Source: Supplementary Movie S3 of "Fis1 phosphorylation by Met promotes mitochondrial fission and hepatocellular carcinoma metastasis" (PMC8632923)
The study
The authors study the receptor tyrosine kinase Met and its ligand, hepatocyte growth factor (HGF), in human hepatocellular carcinoma cells, and ask whether this signalling has anything to do with mitochondrial dynamics and cell movement.

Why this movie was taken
It is one of a pair of live recordings of Huh7 cells used to look at mitochondrial shape and division. This one shows cells treated with HGF (the experiment used 100 ng/ml, 20 min); Supplementary Movie S2 shows cells without HGF. It is a single greyscale panel in which the bright signal is mitochondria. The methods describe Huh7 cells with mitochondria stably marked with mCherry, but the label is not stated for this movie. Methods for this type of recording give a 100× oil objective, and one image set every 15 s, 200 times, with 7 slices over 3 µm. The file has only 20 frames, so its real frame interval is unsure. No clock or scale bar is visible in the frames seen.

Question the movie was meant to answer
What do the mitochondria of HGF-treated Huh7 cells look like, and how do they behave over time?

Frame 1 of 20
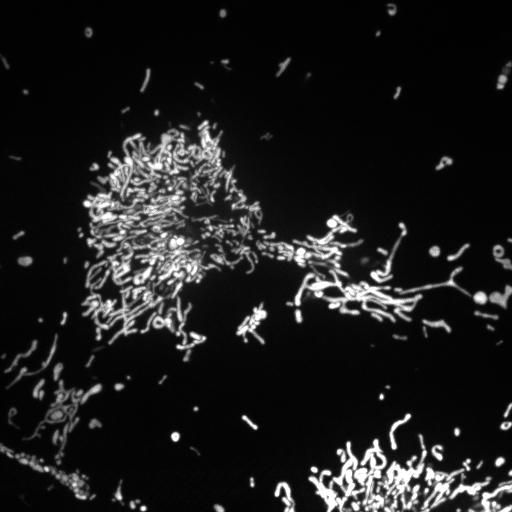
These Huh7 liver cancer cells are seen only through their mitochondria, whose shape reflects a balance between fusion, run by mitofusins and OPA1, and fission, in which the GTPase Drp1 constricts the tubule, often where ER and actin have already narrowed it. Motors carry the organelles along microtubules, so the same machinery sets where ATP is made. HGF activates Met, a kinase that drives motility in many epithelial cells. The experiment asks whether that signal also reaches mitochondrial division; the cells have already received HGF, so this frame is not an untreated baseline.

The central cell holds a dense population of mostly separate short rods and curved tubules rather than one continuous net, crowded around a darker gap that may be part of the nucleus. A narrow file of mitochondria leads into a broader group of longer, aligned tubules, probably following microtubules in an extension, and one thin branched tubule lies beyond it. Dots, rings and swollen spheres sit among scattered organelles at the periphery, some perhaps belonging to neighbouring cells. This looks like a partly fragmented population, but one frame cannot separate active fission from slow fusion, stress or tubules leaving the focal plane, nor attribute it to HGF.

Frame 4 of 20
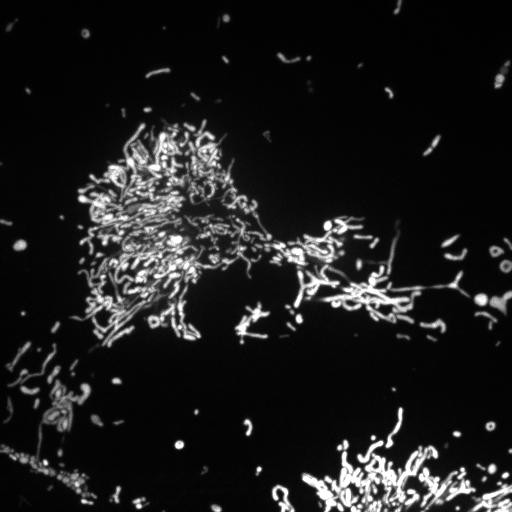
The mitochondria are being moved and bent while the cell bodies hold position, so over this interval transport and reshaping outpace any visible migration. The tubules in the extension regroup, with the end nearest the cell body briefly forming a more connected, branched arrangement before loosening again; at this density, crossing tubules can imitate fusion. The long branched tubule keeps its junction throughout, so part of the population remains joined. Beside the neighbouring cell, a lone tubule curls into a hook and straightens without breaking, probably under motor forces acting on parts of it.

A peripheral organelle starts as a loop with a tail, then stretches into two collinear lobes with a narrow waist. That fits Drp1 constriction, but the same loop folded or turned on edge, or two touching mitochondria, would look alike, and no separation is seen. A short rod just off the tip of the extension's inner limb is another tempting fragment, but a dark gap already divided it from the limb at the first frame. The central population is still largely short rods, with more loops and curls but no clear net fragmentation.

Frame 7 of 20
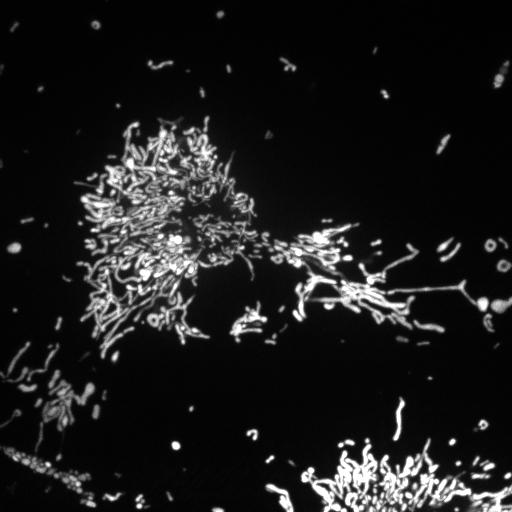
Mitochondria are meeting and parting at the cell margins, while overall fragmentation does not visibly increase. Beyond the central cell's edge, a curved tubule spreads into a Y on its own, and a nearby dot then joins its fork. The joining fits mitofusin-driven outer-membrane fusion, but contact without fusion would look alike. Beyond the extension, two neighbours briefly form a C shape and then lie apart as parallel rods, which could be a kiss-and-run encounter or simple overlap; without evidence of matrix mixing, neither can be settled.

The earlier waisted organelle nearly loses its waist and remains one rod, weakening it as a fission candidate. The long branched tubule offers no better one: the gap where its shaft meets the bundle was already present at the first frame, closed for a while and has now reopened, as expected of two ends that touch on and off. The separate rod below the extension's inner limb swings round and comes to lie against it. The branched tubule's junction persists, and a thin tubule nearby bends into an elbow without obviously breaking, probably under motor pulling or cytoskeletal forces. The cell bodies still hold position, so HGF-driven migration is not evident here.

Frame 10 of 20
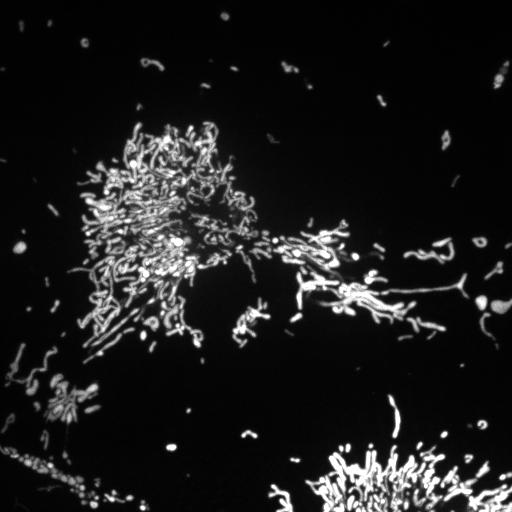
Mitochondria in and around the extension are making and losing contacts, so remodelling is running in both directions. The elbowed tubule comes away from the bundle, shifts outward, probably carried by microtubule motors, and ends lying across the end of the hooked organelle beyond it, so the two look like one long, winding tubule. Its tip seems to project past the hook, which favours crossing or side contact over end-to-end fusion.

At the extension's inner limb, the short rod that had come to lie against the limb swings away and stays apart. It looks like a newly cut fragment, but it was already a separate rod before that contact, so this is two mitochondria parting rather than evidence of Drp1 scission. The organelle that earlier showed a waist opens into a loop with a short tail again, so its waist was probably a folded or edge-on loop, not a constriction. Beyond the central cell's edge, another rod curls one end back onto itself into a small closed ring on a stalk, by touching or fusing with its own side.

The lone tubule beside the neighbouring cell bends, then develops a narrow waist near its tip without dividing. The gap at the base of the long branched tubule narrows but persists. The central population remains mostly short rods and loops, and the cell bodies barely move.

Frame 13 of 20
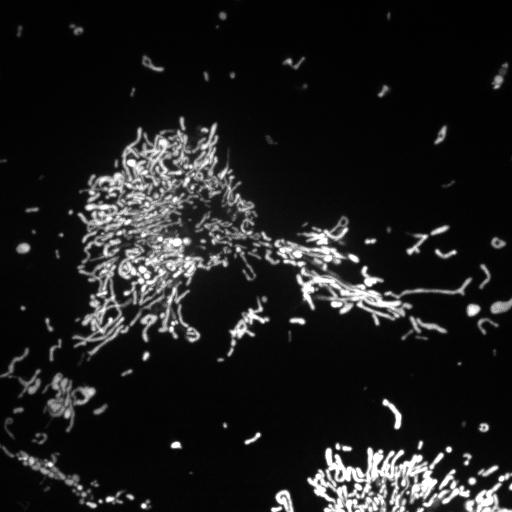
Mitochondrial connections at the periphery are proving short-lived. The winding tubule beyond the extension comes apart early in this interval, releasing its hooked end as a separate organelle. The remaining piece swings against the thick rod that had been lying beside the hook, so that the two briefly look like one, and then parts from it as a forked tubule. Each organelle that separates here existed on its own before the contact, so these partings need no Drp1 cut; they favour transient contact or kiss-and-run over full end-to-end fusion.

The rod beside the extension's inner limb turns but stays apart. The lone tubule's waist fills out without dividing: constriction or thinning need not end in scission. The long branched tubule bends and recovers, keeping its shaft. Its base hangs free of the bundle, with a bead at the end that almost pinches off and then thickens back onto the shaft. One arm shrinks to a stub while the other lengthens somewhat, perhaps by retracting, by the branch point sliding or by leaving focus.

The central mitochondria keep rearranging, with tubules protruding at the upper margin, yet no net fragmentation or cell migration is clear.

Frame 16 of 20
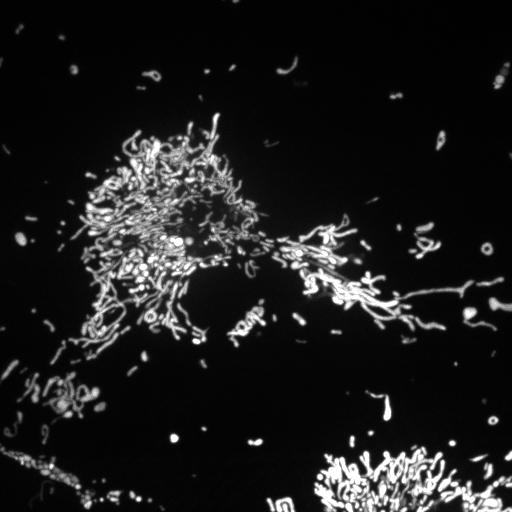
Mitochondria are being stretched as well as moved. The lone tubule beside the neighbouring cell straightens and sends a thin thread out of its far end; the thread then bends sharply while the rest thickens toward a bulb nearer that cell, with no visible break. The likely mechanism is a motor pulling membrane along a microtubule: in other cells the kinesin KIF5B rapidly extends thin tubules from mitochondria, and these can later fuse or retract (PMC7478960). Neither outcome is seen here.

On the side of the central cell facing a dimmer cluster of mitochondria, tubules have begun to reach into the gap between them, so transport is now carrying mitochondria outward there, probably along microtubules in a thin process. Beyond the extension, the forked tubule and the curved rod approach, seem to touch, then collapse into a compact looped cluster with one rod apart, extending the pattern of short-lived contacts. A bent tubule swings into line with the long branched tubule's tip, yet a gap remains, so this is alignment rather than fusion. That tubule's base meets the bundle again, as before.

The central population stays mostly short rods and loops, without clear net fragmentation, and its main mass holds position.

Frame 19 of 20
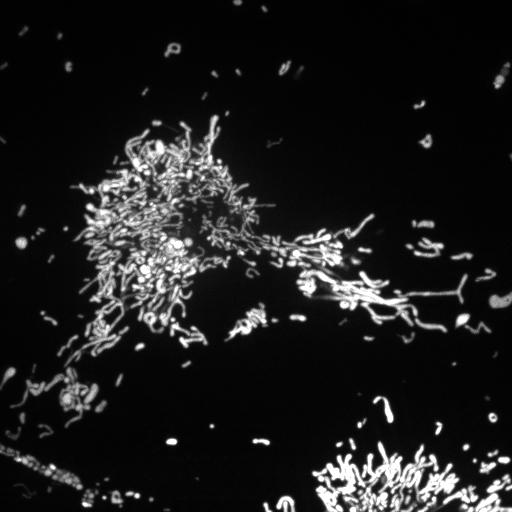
Mitochondrial shape changes are reversing without scission. The thread drawn from the lone tubule beside the neighbouring cell stays extended at first, then shortens into a thicker hook still joined to its bulb. Its pulling force has probably been released, letting membrane tension draw it back; no fragment is seen to break off. Beyond the extension, a ring draws out into a loop with a tail and then looks like a short rod with a knob. The loop turning on edge or folding would explain this most simply; ends coming apart, or a cut by Drp1, are also possible.

The clearest directional change is at the central cell's margin facing the dimmer cluster: mitochondria there cover nearly three times the area they did at frame 13, and one long tubule now spans most of the gap. Motors are probably delivering mitochondria along an existing thin process, because the main mass stays where it was.

The looped cluster spreads and partly separates into rods, again favouring temporary contact. The tubule that had aligned with the long branched one curls away, supporting alignment without fusion, while the shrunken arm lengthens partway, so its loss was at least partly reversible.

The central population remains mostly short rods and loops. This recording shows continuous remodelling, but no clear net rise in fission.

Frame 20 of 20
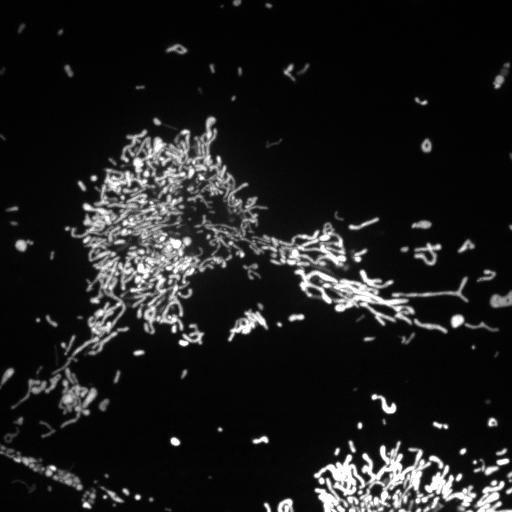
Mitochondria are still bending, rounding and changing partners, with no visible shift toward a more divided population. The lone tubule beside the neighbouring cell curls its thick end into a hook, while its thin end now carries a small bead. It stays continuous, so forces along it are reshaping the membrane without scission. Nearby, a short bent rod becomes two unequal lobes with a very narrow join or gap between them. This is a late fission candidate, but the recording ends before the lobes can be seen moving apart. The organelle that changed from ring to rod is folded into a compact, loop-like shape again, which argues that its ring had turned or folded rather than been cut.

At the extension's upper edge, a thick tubule that was joined to a thin loop only at a narrow point now lies clearly free; loss of contact explains this as well as division does. The long branched tubule keeps its junction, and its base lies free beside the bundle. A swollen mitochondrion beyond it rounds from a teardrop to a sphere, probably as pulling eases. The long tubule from the central cell now reaches the edge of the dimmer cluster, by contact or overlap. The main mitochondrial masses hold position, so this is redistribution of mitochondria, not visible migration.

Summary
Mitochondrial shape in these HGF-treated Huh7 cells depends on fusion, fission and motor transport along the cytoskeleton. At frame 1 the central cell already holds mostly short rods, curved tubules and loops, with longer aligned tubules in its extension, and this mix persists to frame 20. Against that steady background, individual organelles keep changing. By frame 7 peripheral mitochondria meet and part. At frame 10 a tubule lies across a hooked neighbour; it leaves it by frame 11, swings against a thick rod and leaves that by frame 13. Around frame 16 a lone tubule beside the neighbouring cell is drawn into a thread, probably by a motor; by frame 19 it shortens, and by frame 20 it is curled but unbroken. From about frame 14 tubules from the central cell reach toward a dimmer cluster, and one reaches its edge by frame 20. The main mitochondrial masses barely move, so remodelling outpaces migration. Times are frame numbers: at 15 s per frame the movie would span under 5 minutes, but sampling from a longer recording is possible.

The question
This movie answers the question partly. It shows clearly what the mitochondria look like: mixed, mostly short rods and loops, with longer tubules in the extension and some rings and swollen spheres. They move, bend, touch and separate continuously. No fission is proven. The rod parting from the extension's inner limb at frame 8 was already separate at frame 1, and the tubule freed at the extension's upper edge and the two-lobed organelle, both at frame 20, are unresolved. Compared with the untreated Movie S2, whose cells hold longer, more branched networks, this field has about 30% more free mitochondrial ends per unit length. That difference is present from frame 1. A small late rise in free ends in the central cell, under a tenth, is about matched in the untreated cell. The contrast fits a more divided population after HGF, but with one field each and no recording before HGF, cell-to-cell variation could explain it; replicate cells are needed.

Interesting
First, the long branched tubule beyond the extension keeps its shaft and junction throughout, although one arm shrinks to a stub by frame 13 and regrows to only about half its first length by frame 20. Some junctions may be stabilised by ER contacts or a microtubule crossing. Persistence is fairly certain, the cause is not; co-imaging ER, microtubules and Drp1 would test it.

Second, the lone tubule forms a thread and bulb, then partly recoils without breaking (frames 14–20). Motor pulling may therefore deform mitochondria without dividing them. KIF5B extends and retracts such tubules in other cells (PMC7478960), but its role here is a guess; KIF5B depletion or microtubule depolymerisation should reduce threads if motors draw them.

Third, a narrow band beside the central cell holds small, round mitochondria in every frame, while nearby populations stay tubular. This could mark a thin process with limited fusion, or a stressed cell; in other cells, loss of membrane potential makes tubules globular without fission (PMC5762872). A smaller cluster of round mitochondria also appears beside the untreated cells, so roundness need not reflect HGF. A membrane marker, TMRM for membrane potential, and photoactivated matrix GFP for fusion would distinguish these.

